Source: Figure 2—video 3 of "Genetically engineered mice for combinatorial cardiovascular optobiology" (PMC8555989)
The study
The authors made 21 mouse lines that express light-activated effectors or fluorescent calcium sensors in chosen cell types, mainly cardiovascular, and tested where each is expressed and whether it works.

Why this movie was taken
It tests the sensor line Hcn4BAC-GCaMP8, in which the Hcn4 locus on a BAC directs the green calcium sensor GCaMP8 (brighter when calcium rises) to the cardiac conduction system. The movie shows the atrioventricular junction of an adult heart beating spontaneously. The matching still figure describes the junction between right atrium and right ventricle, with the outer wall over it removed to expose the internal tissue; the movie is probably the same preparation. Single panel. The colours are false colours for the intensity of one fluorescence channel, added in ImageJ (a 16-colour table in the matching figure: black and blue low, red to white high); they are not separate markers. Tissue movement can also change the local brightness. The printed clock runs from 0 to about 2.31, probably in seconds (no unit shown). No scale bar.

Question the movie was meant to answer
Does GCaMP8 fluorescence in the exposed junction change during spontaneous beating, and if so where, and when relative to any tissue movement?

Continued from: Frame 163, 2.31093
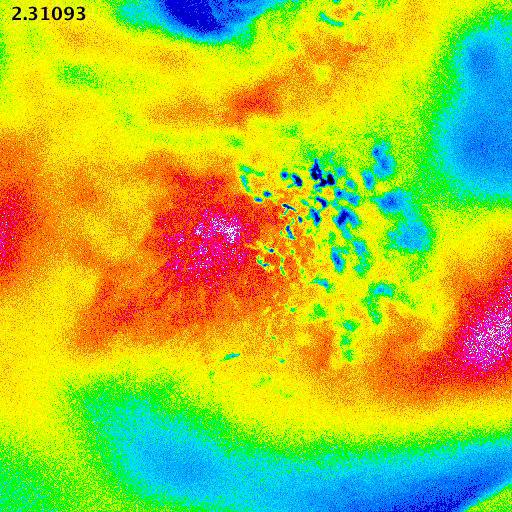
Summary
Hcn4-expressing conduction tissue in the atrioventricular junction undergoes six calcium transients. Its coupled myocytes probably fire action potentials that open L-type channels and trigger store release; SERCA and sodium–calcium exchange then clear the calcium. GCaMP8 reports rise and recovery, but not voltage or these pathways directly.

After low signal until about 0.086, the main sampled rises appear at 0.171, 0.599, 1.027, 1.455, 1.797–1.883 and 2.225–2.311. The first five transients fade over several samples in place; the movie stops before the sixth recovers. Phase matching gives a mean interval near 0.41, about 145 beats per minute if the clock is in seconds. The first transient is the largest and starts from the lowest level, and the interval after it is probably the shortest (near 0.38).

Activation is uneven. The upper margin brightens first, then the side of the central area away from the landmarks, and the landmark side of the focus last; that side also stays bright longest. Slow nodal conduction could explain this, but so could different calcium kinetics. The tissue also shifts slightly at each beat.

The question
The movie largely answers the question. GCaMP8 changes on every beat, broadly across the central area and toward the nearer bright edge, most strongly at the focus beside the dim landmarks. Compare 0.000 with 0.599, 1.883 and 2.311. The landmarks move far less than the signal spreads, and the opposite edge stays nearly constant, so movement cannot explain most of the gain.

Some tissue movement comes before the central rise. At 2.140, and less cleanly at 0.086, neighbouring tissue and the landmarks have already moved while the focus and upper-margin patch show no clear rise. By 0.514, 0.941, 1.369 and 1.797 the shift is larger and the upper margin is brightening; the focus then rises steeply as the landmarks return. So the first pull probably comes from other muscle, whose own calcium is not resolved. Sensor lag and the coarse sampling leave the exact lead uncertain.

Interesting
1. Upper-margin cells brighten before the landmark side (0.514–0.599, 0.941–1.027, 1.369–1.455, 1.797–1.883, 2.225–2.311). The half-rise lag, interpolated between coarse samples, is roughly 0.02–0.06. This could be slow conduction into nodal tissue: few, small, weakly conducting gap junctions slow the AV node in other work (PMC3572393). The order is fairly secure; the cause is not. Fast voltage and calcium mapping, with adenosine to slow the node, would test it: the lag should lengthen.

2. The junction moves before its focus fires. Neighbouring atrial muscle could be pulling it; I am fairly confident of the order, less of the source. Blebbistatin should remove the movement and leave the transients, and an atrial electrogram would time the pull.

3. The beat is slow. Isolated, perfused mouse hearts averaged 267 beats per minute, with AV block or bigeminy in some (PMC10663365), so this could be slow sinus rhythm in a cool heart, conduction with block, or a junctional escape rhythm. Undersampling of a near-normal rate (about 555 per minute) would play each transient backward, making its true rise slow and fall fast, which is unlikely. Simultaneous sinus, atrial and His recordings would decide.

4. The first transient is the largest, and the tissue was more fully recovered at clock zero than at the same stage before later beats. A longer pause probably preceded the recording, letting stores and release recover. A longer movie with paced pauses would test this: longer rests should give larger transients.

